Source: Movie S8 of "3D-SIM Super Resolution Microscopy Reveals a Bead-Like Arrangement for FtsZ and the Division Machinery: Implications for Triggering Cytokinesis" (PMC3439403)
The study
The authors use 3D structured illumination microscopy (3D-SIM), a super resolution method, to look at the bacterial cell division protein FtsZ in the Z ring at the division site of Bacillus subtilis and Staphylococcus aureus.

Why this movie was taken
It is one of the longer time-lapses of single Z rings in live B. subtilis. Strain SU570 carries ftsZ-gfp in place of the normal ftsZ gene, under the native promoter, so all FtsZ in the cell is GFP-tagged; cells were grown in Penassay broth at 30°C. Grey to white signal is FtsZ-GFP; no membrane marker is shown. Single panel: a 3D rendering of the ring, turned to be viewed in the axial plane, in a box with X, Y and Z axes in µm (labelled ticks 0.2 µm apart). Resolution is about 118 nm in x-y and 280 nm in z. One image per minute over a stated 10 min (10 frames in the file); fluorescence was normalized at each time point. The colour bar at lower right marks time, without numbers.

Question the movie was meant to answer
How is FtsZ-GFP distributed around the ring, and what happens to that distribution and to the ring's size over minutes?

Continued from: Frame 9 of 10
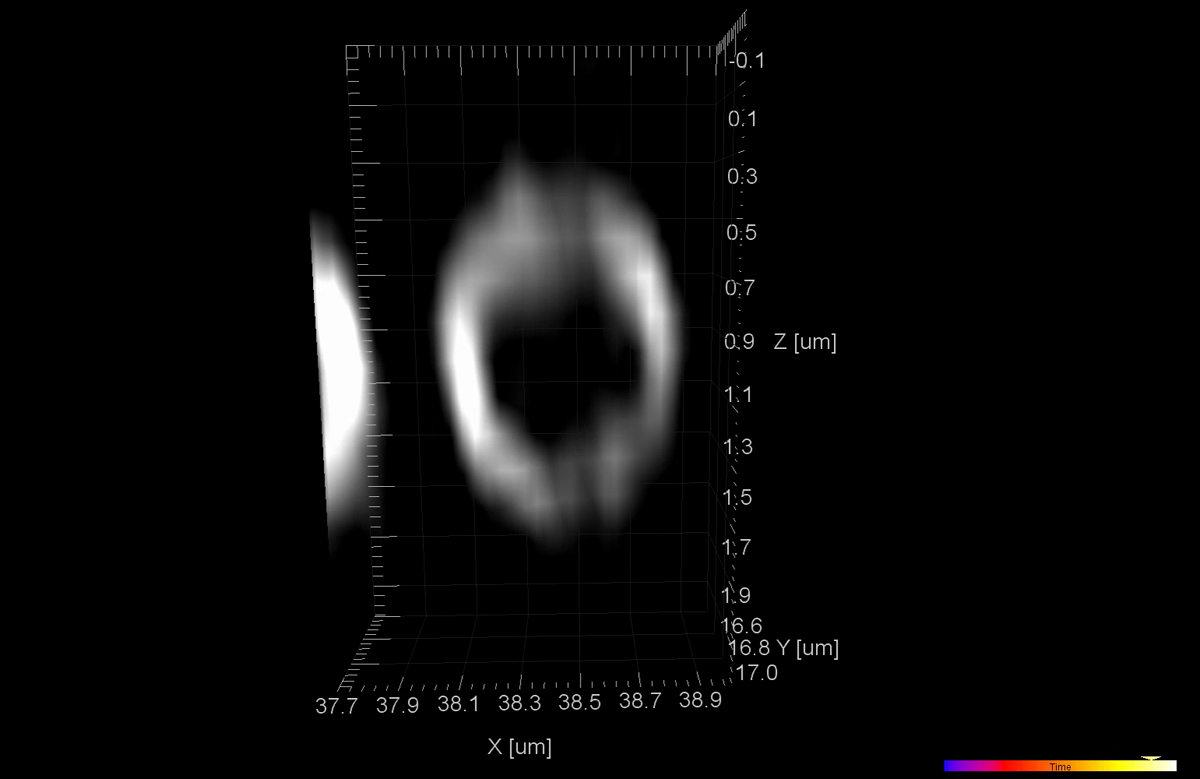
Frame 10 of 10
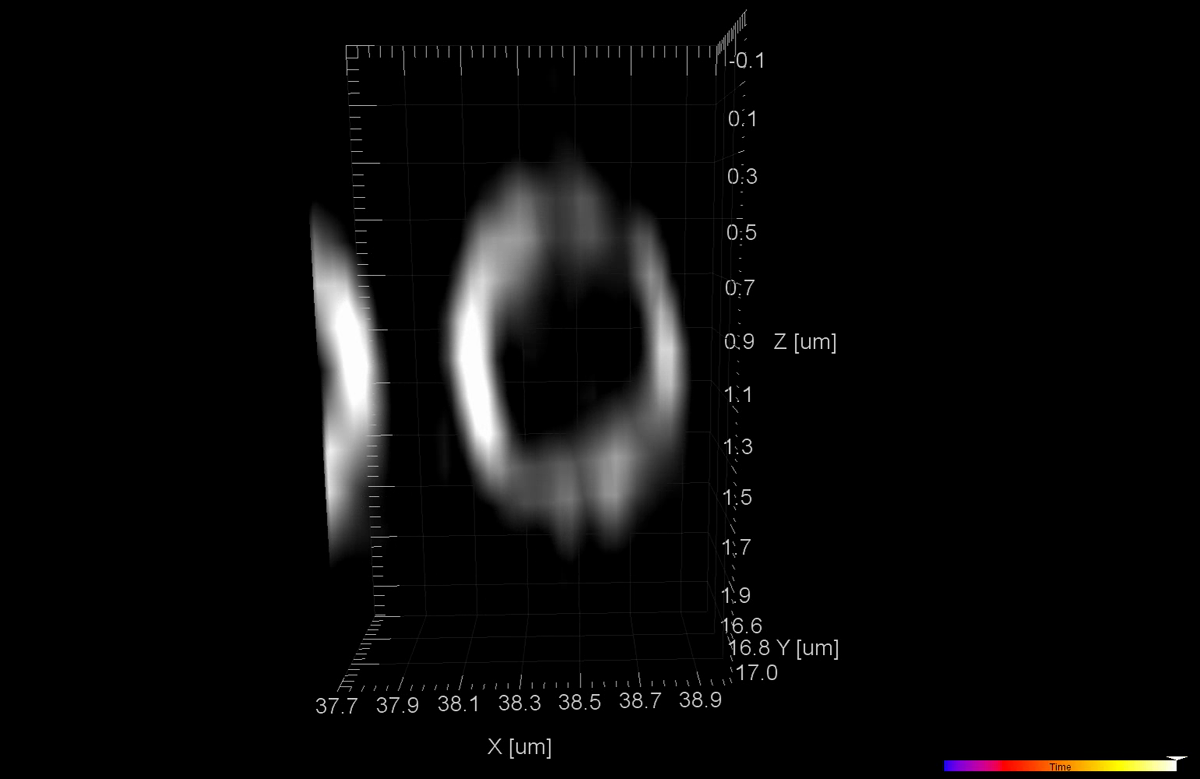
FtsZ has been reshuffled once more, and the ring ends the series as patchy as it began. The low-x wall remains densest and its dense arc now reaches further up. The upper high-x wall has lost relative density, opening a sparse stretch between that wall and a weak patch that has reappeared near the middle of the top. The high-x peak now sits lower, although by less than the axial resolution. Along the bottom, the patch on the high-x side has strengthened while the lower low-x corner has thinned, largely undoing the last minute's change.

These reversals rule out slow, steady travel of one patch, but do not separate filament loss and reassembly on the spot from treadmilling, which itself works by adding subunits at one filament end and losing them at the other and is too fast to follow at one image per minute. The neighbouring signal now shows a curved arc with a dimmer interior, strengthening the case for another cell's Z ring.

The ring's centre is still open, but its lateral walls are about 0.66 µm apart against 0.78 µm at the start, a nearly steady loss of about 12 nm per minute. FtsZ has therefore remodelled extensively while the ring narrowed by about 15%, most likely through slow constriction. The reshuffling does not track the narrowing, since patterns reverse while the width only falls.

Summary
FtsZ polymerises beneath the membrane at midcell, making the Z ring that recruits the septal wall machinery. From other work, subunits exchange with the cytoplasm in well under a minute, coupled to GTP hydrolysis (half-time 10–30 s in *E. coli* [PMC2432035]), so the ring outlasts its parts. Here an assembled, open ring was already patchy at 0 min, densest on its low-x wall. Within 1 min FtsZ had redistributed, and by 2 min it was more even. At 3 min it gathered along the low-x wall and bottom. The bottom then thinned (4 min), refilled (5 min) and thinned again (6 min). At 7 min a dense patch lay at the bottom on the high-x side; it faded by 8 min and partly returned by 9 min, when the ring was as patchy as at the start. Filament loss and assembly probably explain these reversals, either on the spot or as treadmilling too fast to follow at one image per minute.

Throughout, the ring narrowed slowly. The distance between the centres of its lateral walls fell in every interval, from about 0.78 to 0.66 µm, and its outer width at half-maximum from about 0.89 to 0.78 µm.

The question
FtsZ is unevenly distributed, with dense arcs separated by sparse stretches, and this pattern changes every minute. The movie answers that part clearly: compare frames 1, 3, 6, 8 and 10, with the bottom's reversals in frames 4–7. Sparse stretches need not be true gaps at this resolution, and normalisation permits only relative comparisons.

Ring size decreases modestly: wall spacing falls about 15% over 9 min, roughly 12 nm per minute, with the centre open to the end. The total, about 0.11 µm, is close to the x-y resolution, but that limit applies to separating two objects, and the wall positions follow a steady trend with a scatter of only about 0.006 µm. In the authors' constricting ring (Movie S9), the corresponding spacing falls by more than half in the same time; in a one-minute series (Movie S4), ring width varies by only a few percent. Shrinking scale is unlikely, because the full perspective range of the box is about 5%. Tilt would need about 30° and would not explain the accompanying, noisier loss of height, though it could contribute. Slow constriction is therefore the likeliest reading, but no membrane or wall marker shows it directly. Redistribution is much larger and faster than narrowing and reverses while width does not, so the two are not matched minute by minute.

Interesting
1. The ring is probably constricting slowly while FtsZ keeps redistributing, so remodelling need not stop when narrowing begins. Confidence is moderate. Fit the ring in the original 3D data, correct for tilt, and add a membrane or new-wall label over a longer series.

2. The low-x wall is usually among the densest regions and the top often sparse, despite rearrangement elsewhere. Anchors or wall synthesis might bias filament assembly there. Confidence is low, because optics also favour the sides over the top and bottom. Image vertically trapped cells with the ring in the x-y plane, alongside labelled FtsA or SepF.

3. The neighbouring signal, a faint streak in frame 5 and bright from frame 6, is probably another cell's patchy ring (fairly likely, since frame 10 shows a curved arc). It could serve as an internal control: independent fluctuations would favour local FtsZ dynamics, synchronous ones an imaging effect. Image both complete rings at second-scale intervals, with a fixed-cell control and a GTPase-deficient FtsZ mutant.

